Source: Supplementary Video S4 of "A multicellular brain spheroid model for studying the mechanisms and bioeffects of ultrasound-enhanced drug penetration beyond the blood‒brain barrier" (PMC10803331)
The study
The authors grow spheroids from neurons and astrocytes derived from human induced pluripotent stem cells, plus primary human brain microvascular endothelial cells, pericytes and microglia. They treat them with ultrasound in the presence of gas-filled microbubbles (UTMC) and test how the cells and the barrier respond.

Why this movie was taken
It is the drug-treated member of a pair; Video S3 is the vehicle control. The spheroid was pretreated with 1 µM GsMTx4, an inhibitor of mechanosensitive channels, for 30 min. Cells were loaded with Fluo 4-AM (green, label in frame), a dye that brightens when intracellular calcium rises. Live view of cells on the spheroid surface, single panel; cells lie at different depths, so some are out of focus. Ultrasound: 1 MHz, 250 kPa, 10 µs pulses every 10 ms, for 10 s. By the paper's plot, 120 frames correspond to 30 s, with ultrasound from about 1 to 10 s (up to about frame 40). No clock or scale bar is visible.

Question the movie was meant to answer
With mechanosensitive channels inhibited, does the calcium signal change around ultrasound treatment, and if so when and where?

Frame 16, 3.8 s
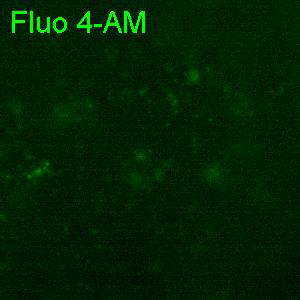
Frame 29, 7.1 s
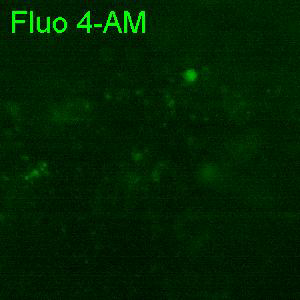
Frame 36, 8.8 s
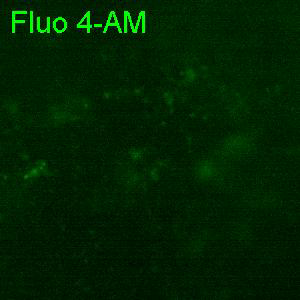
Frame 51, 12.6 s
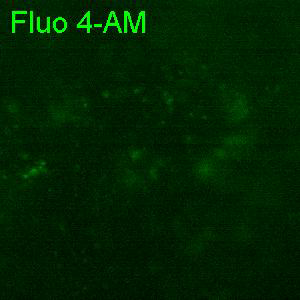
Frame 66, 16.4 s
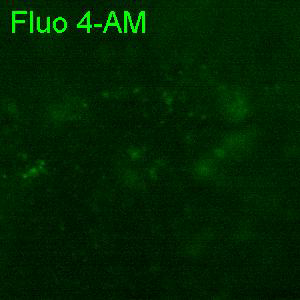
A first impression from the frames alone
One cell flashes at the tissue jolt, then loses its own resting signal for good. Frames: the cell is stable for over 6 s, nearly doubles in one 0.25 s step, fades over about two seconds, passes below its starting brightness near 8.6 s and is almost at background by about 11 s. It stays dark to 30 s. Knowledge: pumping calcium out returns a cell to baseline, not below it, whereas a perforated membrane lets calcium in and Fluo-4 out. Inference: this may be a single-cell sonoporation event with calcium entry and dye loss resolved in sequence, by a route GsMTx4 should not block. The gradual decay would give a leak rate and so a bound on pore size and open time. Being pushed out of focus is the main rival.

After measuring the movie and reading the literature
One cell flashes, then seems to leak dye
In one of the roughly 50 dye-bright spots in this movie, a small round cell more than doubled in brightness within a quarter second of an ultrasound-time jolt and then faded to nothing over about five seconds, which fits a torn membrane leaking dye, although no second dye was present to prove it.

A torn cell loaded with a calcium dye should brighten as calcium enters and then dim as the dye escapes. The first reader saw one small round cell do this in the GsMTx4 movie and proposed perforation. The test that would settle it, a second dye in the same cell, is absent, so the cause remains inference.

The observation is real, in one cell. It is steady at 45 counts for 27 frames, jumps 2.6-fold in frame 28, crosses below its starting level at frame 34 and is at background after frame 46. The jump shares its frame with a tissue jolt. The fall fits one exponential, time constant 1.49 ± 0.02 s, to zero. Of 49 spots in this movie, this is the only one that flashed and vanished; 18 of 21 sites that gained signal kept most of it.

Could the jolt have pushed it through focus? Blurring the flash to the later brightness predicts widths of 5.8 to 9.0 pixels, while the cell measures 4.0 to 4.5. Summed light is lost, and 29 other spots keep about 90% of their contrast. Against this, some spots lose up to 40%, and the cell's last faint trace does widen, so a focus contribution is not fully excluded. A cell that merely pumped calcium down from an abnormally high resting level would also look empty here.

The vehicle movie gives partial support. One of three bright round bodies starts fading as its field shifts and neighbours light up, at constant width while it halves. But it never flashes, its decay is not cleanly exponential, and its late remnant widens and shifts. It may be the same process with dye already near saturation; that is untested. The propidium movie shows that perforation occurs in this setup.

I put dye leakage through an unsealed hole at about 70%. Identity, viability, pore size and any effect of GsMTx4 are untested, with one object per condition.

The paper reports perforation and mean influx. Its Figure 4, Figure 3, the supplementary text, Figure S2 and the legends show no cell losing dye. The nearest work opened, PMC13139967, already describes Fluo-4 peaking and then dropping in PI-positive endothelial cells and attributes it to leakage. What is left is one well-resolved example in a 3D human spheroid at mild pressure.

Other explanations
1. Moved through the focal plane by the jolt, 12%. For: coincident jolt; spot narrows at the flash; faint tail widens; some nearby spots lose contrast; if the optics section, light can vanish with little widening. Against: measured widths 4.0-4.5 versus 5.8-9.0 predicted by blurring; the dot 17 px away reads 1.01, 1.04, 0.84, 0.95 while the cell reads 2.77, 1.84, 0.93, 0.39.
2. Calcium pumped below an abnormally high resting level, 10%. For: many responding cells are nearly invisible before they respond, so a normal resting cell could look like background; this cell began unusually bright. Against: steady for 27 frames, then zero within noise; S3 body loses far more signal with no transient. Not excluded without a calcium-insensitive dye.
3. Cell, bleb or debris displaced or burst, 7%. For: small round object; S3 remnant shifts late. Against: S4 object stays centred and keeps its width until faint. A bleb leaking in place remains possible.
4. Bleaching, saturation, repeated frames, display scaling, under 1%: other bright spots constant, no repeated frames.

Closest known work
PMC13139967 (opened), nearest: Fluo-4 and PI in bEnd.3 monolayers, microbubbles, 10 s ultrasound, 0.5 MPa. In regions with strong PI uptake calcium signal peaked at 7-10 s then became significantly lower, 'likely due to fluo-4 dye leakage from excessive membrane poration'; cell #5 is named for indicator leakage. Same: rise then indicator loss. Different: mouse monolayer, PI in the same cells (stronger proof than here), about 1.1 s sampling, no GsMTx4, no leak-rate fit in passages read; published after the source paper.
PMC8058710 (opened): laser bubbles, fura-2 and PI; fast large calcium responses accompany PI uptake. No indicator loss in passages read.
PMC12111609 (opened): ATP release and PI/calcein fate; calcein loaded afterwards, so no leak trace.
PMC7823641 (opened): calcium sonoporation and death; nothing on dye leakage in passages returned.
Left as new: one time-resolved, single-exponential example in a 3D human spheroid at 250 kPa in the presence of GsMTx4.

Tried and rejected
Two-exponential decay in S4: collapses to the same rate. Single exponential in S3: imperfect, so 'same first-order leak, four times slower' is withdrawn. Dye halo: outer rings rise 1-3 counts, partly field-wide, uninformative. Reappearance nearby: none within about 30 px; depth untestable. Timing the jolt within frame 28: inconclusive. S3 local pattern correlation falls to 0.40, which goes against stable focus at face value, but strong new responders fill that ring. The end of the S3 census was cut off in the output and is not used. Pore size: not calculable. Ten literature searches; older single-cell sonoporation calcium papers did not surface and are not cited.

